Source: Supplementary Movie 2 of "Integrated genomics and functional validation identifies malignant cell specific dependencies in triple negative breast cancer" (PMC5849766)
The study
The authors select candidate genes from tumour copy number and expression data, silence them by RNAi in breast cancer cell lines and in a non-malignant breast line, and study one of them, the mitotic kinesin motor protein KIFC1 (HSET), in more detail.

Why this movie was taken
It is part of a live-imaging set comparing cells carrying a non-targeting control shRNA with cells carrying a KIFC1 shRNA. This movie shows human MDA-MB-231 breast cancer cells with the doxycycline-inducible KIFC1 shRNA, given doxycycline for 72 h before imaging began. The cells express histone H2B tagged with mCherry, which marks DNA; it appears here in greyscale, as a single panel. Widefield microscope, ×20 objective, one image every 4 min for 50 h in the full recording; which part of it this clip covers is not stated. The video was cropped, and its brightness, contrast and tonal range adjusted for one cell of interest. No clock or scale bar is visible in the frames checked.

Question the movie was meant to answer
How do cells depleted of KIFC1 behave when they enter mitosis, and what becomes of them?

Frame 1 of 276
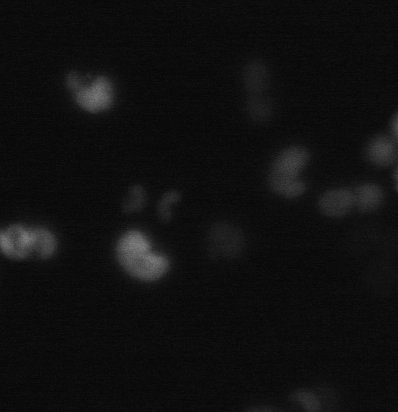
These are MDA-MB-231 breast cancer cells, seen only through their chromatin, because H2B-mCherry is built into nucleosomes; spindles, centrosomes and KIFC1 itself are invisible. Normally a cell condenses its duplicated chromosomes, aligns them on a two-poled spindle and pulls the sisters apart into two nuclei. KIFC1 is a minus-end-directed kinesin-14 that crosslinks and slides spindle microtubules. In other work it gathers extra centrosomes, which many cancer cells carry, into two poles; without it, such cells often build multipolar spindles. The experiment asks whether that happens here, and whether the cells then divide, stall or die.

Most cells are now in interphase: their chromatin is diffuse and smooth-edged, with no clear metaphase plate or separating anaphase sets. Many nuclei are misshapen, including a large, deeply indented one near the centre, one with a small side lobe, and several touching pairs that could be binucleate cells or neighbours. Two small, curved nuclei beside the large one are probably sisters from a recent division. After 72 h of doxycycline, earlier faulty mitoses could explain these shapes, but MDA-MB-231 nuclei are often irregular anyway, so this frame alone cannot assign them to KIFC1 loss. Brightness differences probably reflect reporter expression and focus as much as DNA content.

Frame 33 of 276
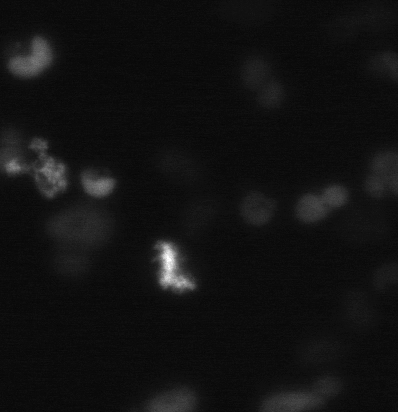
The large indented nucleus has entered mitosis, and its cell is still held before anaphase. Its chromatin condensed early, then gathered into a rough plate with chromosomes left off it. The plate next became a broad, textured disc and is now a bent, L-shaped bar. The disc could be the plate turned face-on as the spindle rotated, or alignment being lost. A bent plate fits chromosomes pulled between three or more poles, as expected if extra centrosomes are no longer clustered, but a tilted bipolar plate could look similar. If frames are 4 min apart, this has lasted about two hours, long enough to suggest that unattached kinetochores are keeping the spindle checkpoint active.

A second cell, to its left, also condensed early and stayed rounded and disordered without a lasting plate. Its chromatin has now been drawn out into one large and two small clumps that are still linked, which may be uneven multipolar separation, scattered chromosomes or early fragmentation. The small, smooth, crescent-shaped nucleus nearby drifted in, so its origin is unclear.

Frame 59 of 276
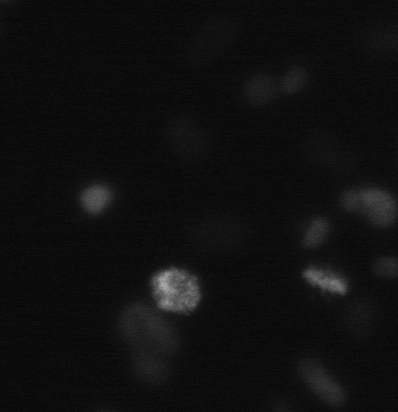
The central cell is still held before anaphase, now probably for more than 200 min if frames are 4 min apart. Its chromatin passes from a bent bar to an open-centred mass, a plate with a loop attached, another bent bar and now a textured disc. Such recurring shapes fit a branched or ring-like metaphase figure turning in a rounded cell, so I now favour rotation over alignment being lost. Bent arms and loops suggest more than two poles, though unlabelled spindles leave this unproven.

The left-hand cell probably died in or just after its faulty mitosis. Its clumps stayed joined by thin strands, then collapsed into a small, intense, smooth crescent with a detached fragment, as in apoptosis, before leaving view; no normal pair of daughter nuclei appeared.

To the right, another cell condensed its chromatin, scattered its chromosomes and gathered them into a compact, straight plate within about an hour. Chromosome alignment therefore still works in some cells, perhaps those with fewer centrosomes or residual KIFC1.

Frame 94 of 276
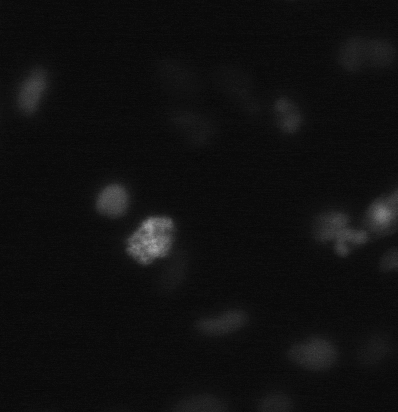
The central cell is still arrested before anaphase, now for well over five hours if frames are 4 min apart. Its chromosomes stay condensed and undivided, so cohesion and the spindle checkpoint are probably both still holding. Midway through the interval the chromatin opens into two joined, ring-like lobes with darker centres. It then becomes an irregular block and finally a notched, textured disc. Paired rings fit chromosomes arranged around several spindle poles seen partly end-on, which strengthens the multipolar reading, although the poles remain unseen. The lobes come back together rather than forming nuclei, so they were not a division.

The right-hand cell behaves differently. It keeps its plate for perhaps 70–90 min, turns it to a ring-like view, then splits it into two parallel, similar-sized sets: a bipolar anaphase. Some cells on doxycycline can therefore satisfy the checkpoint and segregate chromosomes, though slowly. A branched, lobed nucleus now lies nearby and may be one of its daughters, but crowding prevents certain tracing.

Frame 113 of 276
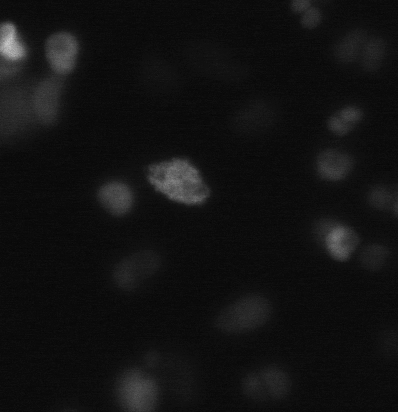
The central cell is still arrested before anaphase, now for about seven hours if frames are 4 min apart. Its chromosomes remain condensed and granular, with no separated sets or smooth nuclear outline, so it has neither divided nor clearly slipped back into interphase. Dark gaps open near opposite edges of the disc, then the mass spreads into a ragged, slightly dimmer oval. The gaps could be chromosome-free zones around spindle poles, again fitting a multipolar figure. Unlike before, no narrow bar returns. The figure may simply be staying face-on, but the chromosomes may also be dispersing. In other work, extended metaphase arrest leads to loss of cohesion and scattered chromosomes (PMC3149067), so my earlier confidence that cohesion holds should be softened.

The branched nucleus to the right was partly an overlap: an oval nucleus slides off it and leaves a small, lobed one. That small lobed nucleus remains the best candidate for a daughter of the recent bipolar division, so segregation in two directions may still leave a misshapen nucleus. Another interphase nucleus keeps two or three lobes, consistent with an earlier faulty mitosis, which was not seen.

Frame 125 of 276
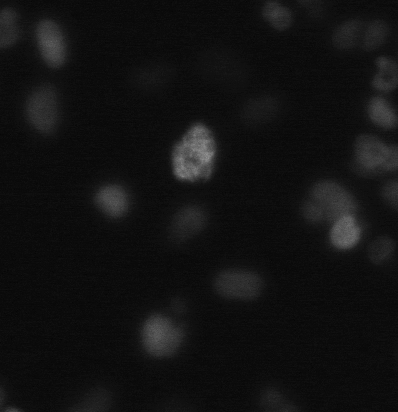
The central cell is still arrested before anaphase, now for about eight hours if frames are 4 min apart, but spindle forces are evidently still reshaping its chromosomes. Over the first half of the interval, the mass turns and draws one end out into a narrow, ragged extension. That end then shortens back into a compact oval, and a dark gap opens inside it. An extension that returns argues against anaphase. It fits chromosomes held on one arm of a multipolar figure, or a bent plate seen edge-on as it rotates, and the gap could again be a spindle pole. The recompaction also weakens my suggestion of steady dispersal. Cohesion fatigue remains possible, since separated sisters cannot be resolved here. The texture stays granular, with no smooth apoptotic clumps or re-formed nuclear outline.

At the left edge, a dense, smooth, notched crescent drifts through the view. It resembles the remains of the left-hand cell that collapsed more than four hours earlier and, if it is the same one, its chromatin has not decondensed, which supports death. On the right, a two-lobed interphase nucleus becomes a crescent with knobs, which fits earlier missegregation, but turning could look similar.

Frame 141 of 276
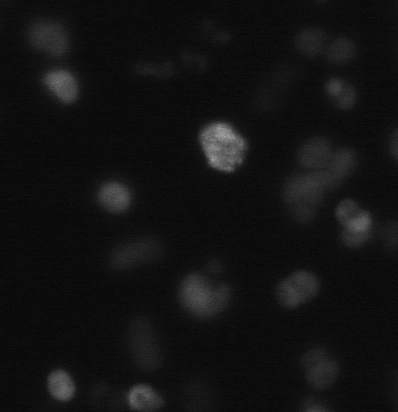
The central cell is still arrested before anaphase, now for about nine hours if frames are 4 min apart. Its condensed chromosomes keep being rearranged but not segregated. The granular oval squares up into a block with a denser band across it, then within a few frames returns to a notched, textured disc. Two sister sets in anaphase would have kept moving apart, so the band more likely shows part of a plate or multipolar figure turning edge-on. The checkpoint is probably still unsatisfied, with enough cyclin B left to prevent slippage. Neither apoptotic collapse nor nuclear re-formation is visible.

Near the top, two weakly labelled neighbours enter mitosis, and one of them divides. The one nearer the right condenses, opens into a broad, ring-like figure, probably a plate seen face-on, then splits between neighbouring frames into two sets that move apart as parallel bars. That is a bipolar anaphase about half an hour after condensation, so its checkpoint was satisfied quickly. The other becomes granular and gathers into a straight plate. At the bottom, two small, intense, smooth bodies appear for two frames, possibly apoptotic fragments, so I cannot assign a death to a particular cell.

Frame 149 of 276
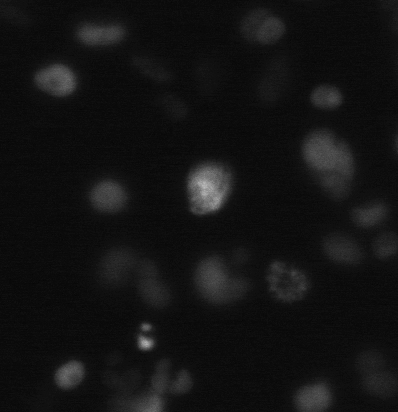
A second cell, to the lower right of the arrested one, has entered mitosis. Its smooth, two-lobed nucleus condenses into granular chromatin and loses its outline within about four frames (roughly 16 min if frames are 4 min apart), suggesting nuclear envelope breakdown. Its chromosomes then form an open rosette around a dark centre. In other cells, chromosomes normally ring the young spindle like this in prometaphase, so the ring does not itself indicate multipolarity; the coming plate will be more telling.

The central cell remains arrested, now for nearly ten hours. Its disc turns and becomes denser in the middle, without separating sets or a re-formed nuclear outline, so tilting seems likelier than exit.

Near the top, the two daughters of the faint cell that just divided swing round, spread apart and lose their sharp, bar-like form, as chromatin decondenses after anaphase. The neighbouring faint cell still holds a straight plate; one daughter briefly lies against its end, so the two together can look like a single bent figure. The small intense bodies at the bottom persist as a crescent with fragments, most likely apoptotic remains of uncertain origin.

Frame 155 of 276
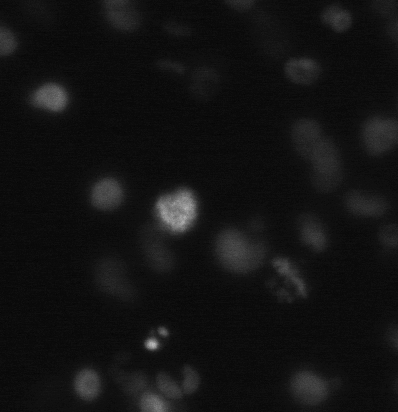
The second faintly labelled cell near the top now divides in two. Its chromosomes have held a thin, straight plate for about an hour, if frames are 4 min apart; it then splits abruptly into two parallel bars that keep moving apart, as expected of bipolar anaphase. It waited roughly twice as long as its faint neighbour before separating its sisters, perhaps for a few late attachments that cannot be resolved here.

The lower-right cell is trying to align its chromosomes. Its rosette breaks up into scattered chromosomes, and within about two frames many gather into a slanted bar, while a loose group stays on one side. These stragglers may not yet have attached to both poles, or a third pole may be holding them. Less than half an hour after the rosette, ordinary delay is just as plausible.

The central cell remains arrested, now for around ten hours. Its granular disc becomes notched and roughly three-cornered, compatible with three poles but also with a tilted plate, and no sister sets separate.

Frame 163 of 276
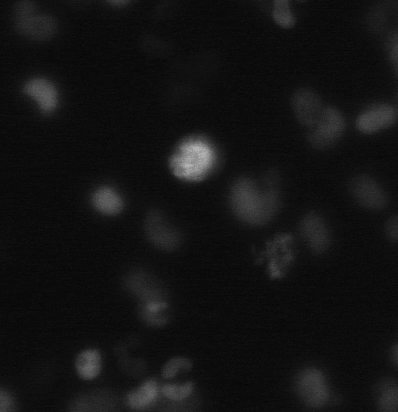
The lower-right cell has gathered most of its chromosomes onto a plate but still cannot complete alignment. The slanted bar tightens and turns upright over several frames, while the loose group on one side shrinks without disappearing, so some stragglers are probably being captured and moved in. In the last frame, the plate broadens abruptly into an open, ring-like figure. Such a fast change suggests the plate turning towards us more than chromosomes scattering, though a third pole holding the outliers remains possible. No sister sets separate, so unattached kinetochores are probably delaying anaphase, perhaps an hour or more after envelope breakdown at 4 min per frame.

The central cell stays arrested, now for more than ten and a half hours: its granular disc briefly grows a pointed edge, then rounds up again as its spindle turns or pulls unevenly.

Near the bottom, the probable apoptotic remains lose their sharp, intense look and end as a dim body with a brighter streak. They may be breaking down, being engulfed by a neighbour, or tumbling out of focus.

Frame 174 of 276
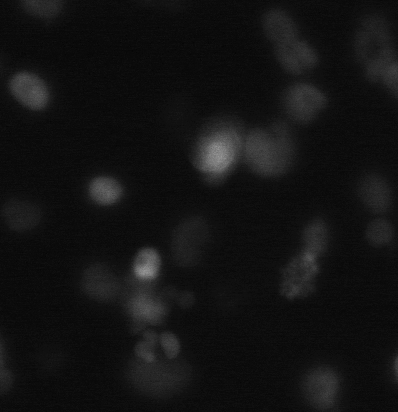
The centrally arrested cell is still undivided after more than eleven hours, if frames are 4 min apart, but its chromosomes blur. Their granular texture fades into a smoother, dense core, while a dimmer halo with a rounded edge spreads around them, first to one side and then more broadly. A rounded mitotic cell lifting or rolling out of the focal plane, while others stay sharp, is the likeliest reason, because its total H2B signal falls only modestly and only in the last frame. Histone leaking from failing chromatin could look similar. Fragments or a re-formed nucleus would point to death or slippage; neither is visible, and no sister sets separate.

The lower-right cell quickly shows a thin, straight plate again, so its ring was mostly a rotated plate. It holds this plate for several frames with a few chromosomes still off one side, then broadens into an open, granular figure without anaphase. Another turn is likeliest, though lost alignment is possible. The unaligned chromosomes probably keep its checkpoint active.

Near the bottom, curved nuclear bodies resolve into a cluster of small lobes, compatible with a multilobed nucleus or apoptotic remains.

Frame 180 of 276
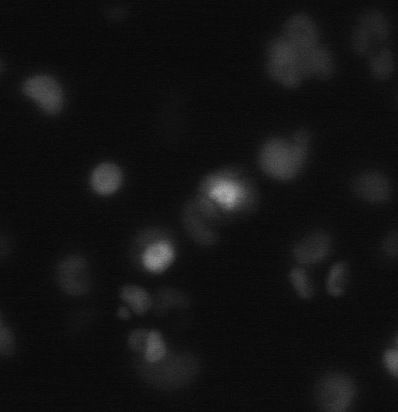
The lower-right cell now satisfies its checkpoint and divides in two. Its open, granular chromosome figure is replaced between neighbouring frames by two separate bars, which move apart, swing round to lie side by side, and end as two similar-sized, smoother, curved daughter chromatin masses. The abrupt split suggests rapid cohesin cleavage once the last chromosomes attached, roughly two hours after envelope breakdown if frames are 4 min apart. The open figure was therefore probably a turned plate, not lost alignment, and a third pole now looks unlikely. No lagging chromosomes are obvious, although small losses would be missed here.

The centrally arrested cell does not divide. Its dense core broadens and blurs, then tightens into a compact, irregular, intense mass still surrounded by a dim halo. That reversal argues against steady leakage of histone and partly favours a rounded cell turning through focus. Compaction could still precede death, but no apoptotic fragments or re-formed nucleus appear.

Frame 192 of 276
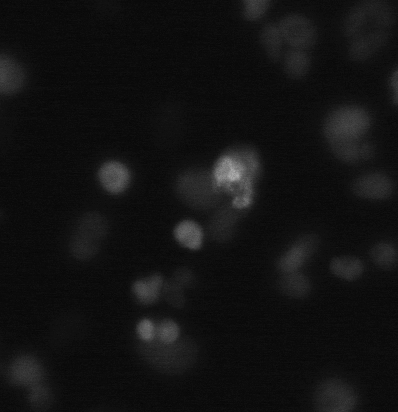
The central cell is still held in mitosis, now for about twelve and a half hours if frames are 4 min apart, and its spindle is still deforming the chromosomes. Their granular texture and full brightness return at once, as expected if the rounded cell had only left the focal plane. The chromatin first shows a ring-like lobe with a smaller lobe attached, closes into a notched disc, then sends out a hooked arm around a dark gap, ending as a dense mass with a ragged tail. Lobes and curved arms again fit chromosomes distributed around more than two poles, although an irregular figure turning, or chromosomes scattering after cohesion fatigue, could look similar. Neither separated sister sets, a re-formed nucleus nor clear apoptotic fragments appear.

The lower-right division appears to have been completed: its daughters move apart, and one becomes a smooth oval nucleus, as chromatin decondenses after mitosis. The other overlaps a neighbour, so its shape is uncertain.

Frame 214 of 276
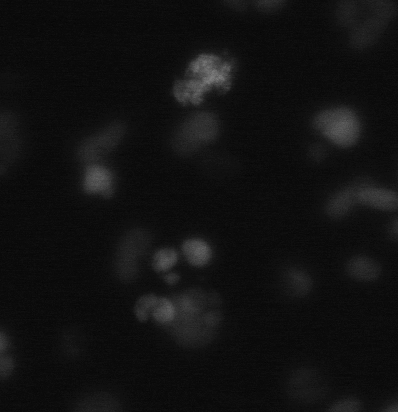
The central cell is still arrested in mitosis, now for about fourteen hours if frames are 4 min apart, and its chromosomes are losing their compact arrangement. They first close into a round, ring-like mass, then a hooked arm reappears. Over the second half of the interval the mass loosens into coarse, separate-looking clumps, and a group is drawn almost clear before ending as a broad lobe against the main mass. Since that group does not keep moving away, this is not anaphase. It may be held by another spindle pole, or sisters may be scattering through cohesion fatigue; sharper focus may exaggerate the loosening. The ragged texture argues against both a re-formed nucleus and smooth apoptotic condensation.

Near the bottom, two small, smooth nuclei circle each other but stay together, as in a binucleate cell, and a nucleus above them keeps a tiny satellite resembling a micronucleus. Their persistence makes living, previously missegregated cells likelier than the apoptotic remains I considered, though those divisions were not clearly seen.

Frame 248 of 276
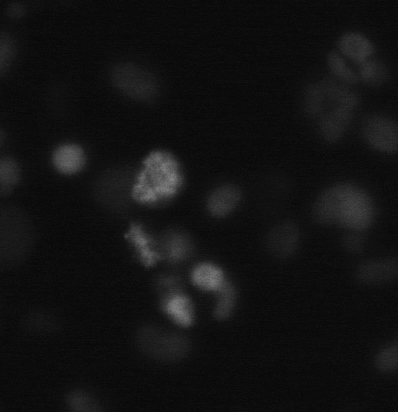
The centrally arrested cell still neither divides nor exits mitosis, now after about sixteen hours if frames are 4 min apart. Its chromosomes stretch into a knobbed band, bend into an arch, then regather into a dense, granular oval. The group nearly drawn clear earlier has rejoined the mass, which weakens progressive scattering by cohesion fatigue and fits persistent, uneven spindle pulling, probably from more than two poles.

Below it, a neighbour divides: the large, faint, lobed nucleus condenses where it lies, forms a textured plate and, about 40 min after condensation, splits into two parallel bars that move apart, a probable bipolar anaphase. A misshapen nucleus therefore does not rule out two-way division. Between these cells, another faint nucleus becomes granular and gathers into a narrow, ragged plate within about half an hour, so alignment can still be quick.

Near the top right, an interphase nucleus resolves into three smooth lobes, one with a round dark spot like a nucleolus, consistent with an earlier faulty division that was not seen. The small nuclei I suggested were binucleate seem to have parted, so they may belong to separate cells, though crowding limits tracing.

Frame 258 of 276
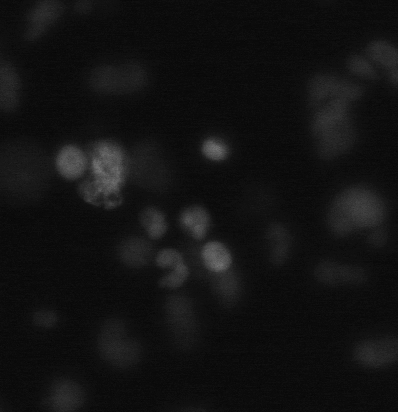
The faint neighbour just below the arrested cell completes chromosome segregation in two directions. Its ragged plate opens briefly into a granular figure, probably the plate turning or anaphase just beginning, then appears one frame later as two parallel sets. Over the next several frames these move apart, lose their texture and become smooth, dimmer ovals, as daughter chromatin decondenses. The plate therefore satisfied its checkpoint quickly, so doxycycline treatment alone does not block division in every cell; KIFC1 level and centrosome number here are unknown.

The central cell is still arrested, now after about seventeen hours if frames are 4 min apart. Its oval opens around a dark gap, then loosens and ends as a dense block with a dimmer, looped lobe below. Uneven pulling from several poles or renewed scattering could do this; cohesion fatigue stays possible, but earlier groups rejoined.

To its right, an oval nucleus becomes smaller and more intense while staying smooth. It may be compacting before death or rounding up, though tilt or focus could contribute.

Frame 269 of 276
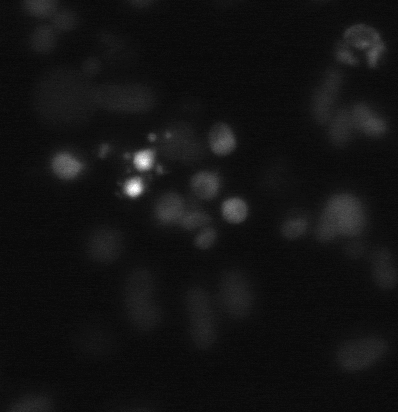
The centrally arrested cell dies, apparently straight from mitosis. After about 17 hours of arrest, if frames are 4 min apart, its granular block becomes a dense, branched mass between neighbouring frames, then sheds rounded bits and condenses into two small, intense, smooth bodies among scattered fragments. The collapse takes about half an hour and resembles apoptotic chromatin condensation and fragmentation. The branched stage could have been a brief attempt at multipolar separation, but the two final bodies are too compact, and ringed by too many fragments, for healthy daughters, and no nucleus re-formed first. In other work, MCL-1 is degraded during long arrest and may time death in mitosis (PMC4868679), while cyclin B1 degradation leads to slippage (PMC3006339); death winning that race is probable here, but unmeasured.

The compacted oval nucleus to its right regains a larger, dimmer oval form, so my suggestion of impending death there was wrong. Near the top right, the three-lobed nucleus comes fully back into view. It keeps a smooth outline and a dark, nucleolus-like spot at first, so it is an interphase nucleus, but its lobes then shrink and their inner edges grow denser, suggesting compaction rather than chromosomes becoming separate and granular.

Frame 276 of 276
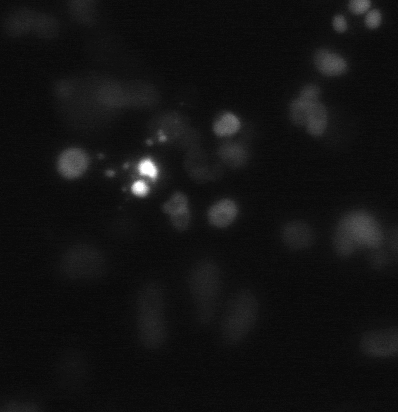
The three-lobed nucleus near the top right breaks up along its existing lobes. The lobes shrink and separate within a few frames into three dense, smooth, rounded bodies, with roughly twice the peak brightness the nucleus had half an hour earlier. I do not read this as a tripolar mitosis: the lobes were present long before, and the nucleus went from smooth, with a nucleolus-like spot, to three bodies in about 30 min without granular chromosomes or a plate. Early apoptotic condensation and nuclear fragmentation are likelier. A multinucleate cell rounding up and drawing its nuclei into view is another possibility; the bodies are less intense than the arrested cell's remains, and the clip ends before their fate is clear. Such lobes could be the legacy of an earlier multipolar or failed division, which was not seen.

The centrally arrested cell stays dead: its two intense bodies draw closer among persistent fragments without decondensing, confirming they are not daughter nuclei.

KIFC1-shRNA cells here therefore reach different ends: arrest and death, or bipolar division, with a probable nuclear breakdown at the end. Without control cells or visible centrosomes, this clip alone cannot attribute those fates to KIFC1 loss.

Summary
During mitosis, a cell condenses its chromosomes, attaches them to spindle microtubules and delays anaphase through the checkpoint until attachment is adequate. H2B-mCherry shows only the chromosomes, so spindle poles are inferred. Times assume 4 min per frame (276 frames, about 18 h).

The central cell, with a large, indented nucleus, condensed its chromosomes at frame 3. For about 17 h they formed bent bars, discs, joined rings and loose clumps without segregating. Between frames 260 and 267 they collapsed into two intense bodies and fragments, resembling apoptosis, and stayed so to the end. A left-hand cell drew its chromatin into one large and two small linked clumps at frames 32–37, then probably died.

Six other cells divided in two: one on the right at frame 82, two faint ones near the top at 139 and 153, one at lower right at 176, and two near the centre at 242 and 251. From condensation to anaphase they took from about half an hour to more than two hours. At the end, a three-lobed interphase nucleus at the top right condensed into three smooth bodies, more probably nuclear breakdown than division.

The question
The movie answers partly. In this doxycycline-treated KIFC1-shRNA population, one cell stalls before anaphase and dies directly from prolonged mitosis: frames 113, 163 and 214 show condensed, undivided chromosomes, and frame 276 shows the remains. This fate is clear. In the companion control movie, one cell goes from condensation to bipolar anaphase in about 28 min at the same frame interval. Bent and ringed figures suggest a multipolar spindle in the arrested cell, which agrees with the authors' description of a multipolar configuration, but poles are not visible. No clean three-way anaphase occurs in this clip; the left-hand cell's uneven clumps are the nearest candidate. A companion KIFC1-shRNA movie does show one, with a granular Y-shaped plate before three sets part. Several treated cells divided in two, some as fast as that control. The movie cannot say how common each fate is, or attribute it to KIFC1 loss, without more control cells, centrosome labels and KIFC1 levels per cell.

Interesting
First, chromosome groups in the arrested cell were drawn almost clear, then rejoined (frames 113–125 and 192–248). Competing poles may pull on chromosomes that remain connected, with some cohesion retained. I am moderately sure of the regrouping but unsure of its cause, because rotation can mimic it. Three-dimensional imaging with tubulin, centrin and kinetochore labels, plus chromosome spreads for cohesion, would test this.

Second, death was abrupt after 17 h of arrest, with no nucleus re-forming first. Survival proteins such as MCL-1, which is degraded in long arrests (PMC4868679), may have run out before cyclin B fell. The death is clear, the mechanism a guess. Caspase and cyclin B reporters, MCL-1 stabilisation and checkpoint inhibition would test it.

Third, neighbours met different fates, from division about half an hour after condensation to 17 h of arrest. Centrosome number, ploidy or residual KIFC1 may set the outcome; the arrested cell began with an unusually large nucleus. The variation is clear, its cause unknown. Centrin imaging, KIFC1 staining of tracked cells and RNAi-resistant KIFC1 rescue would help.

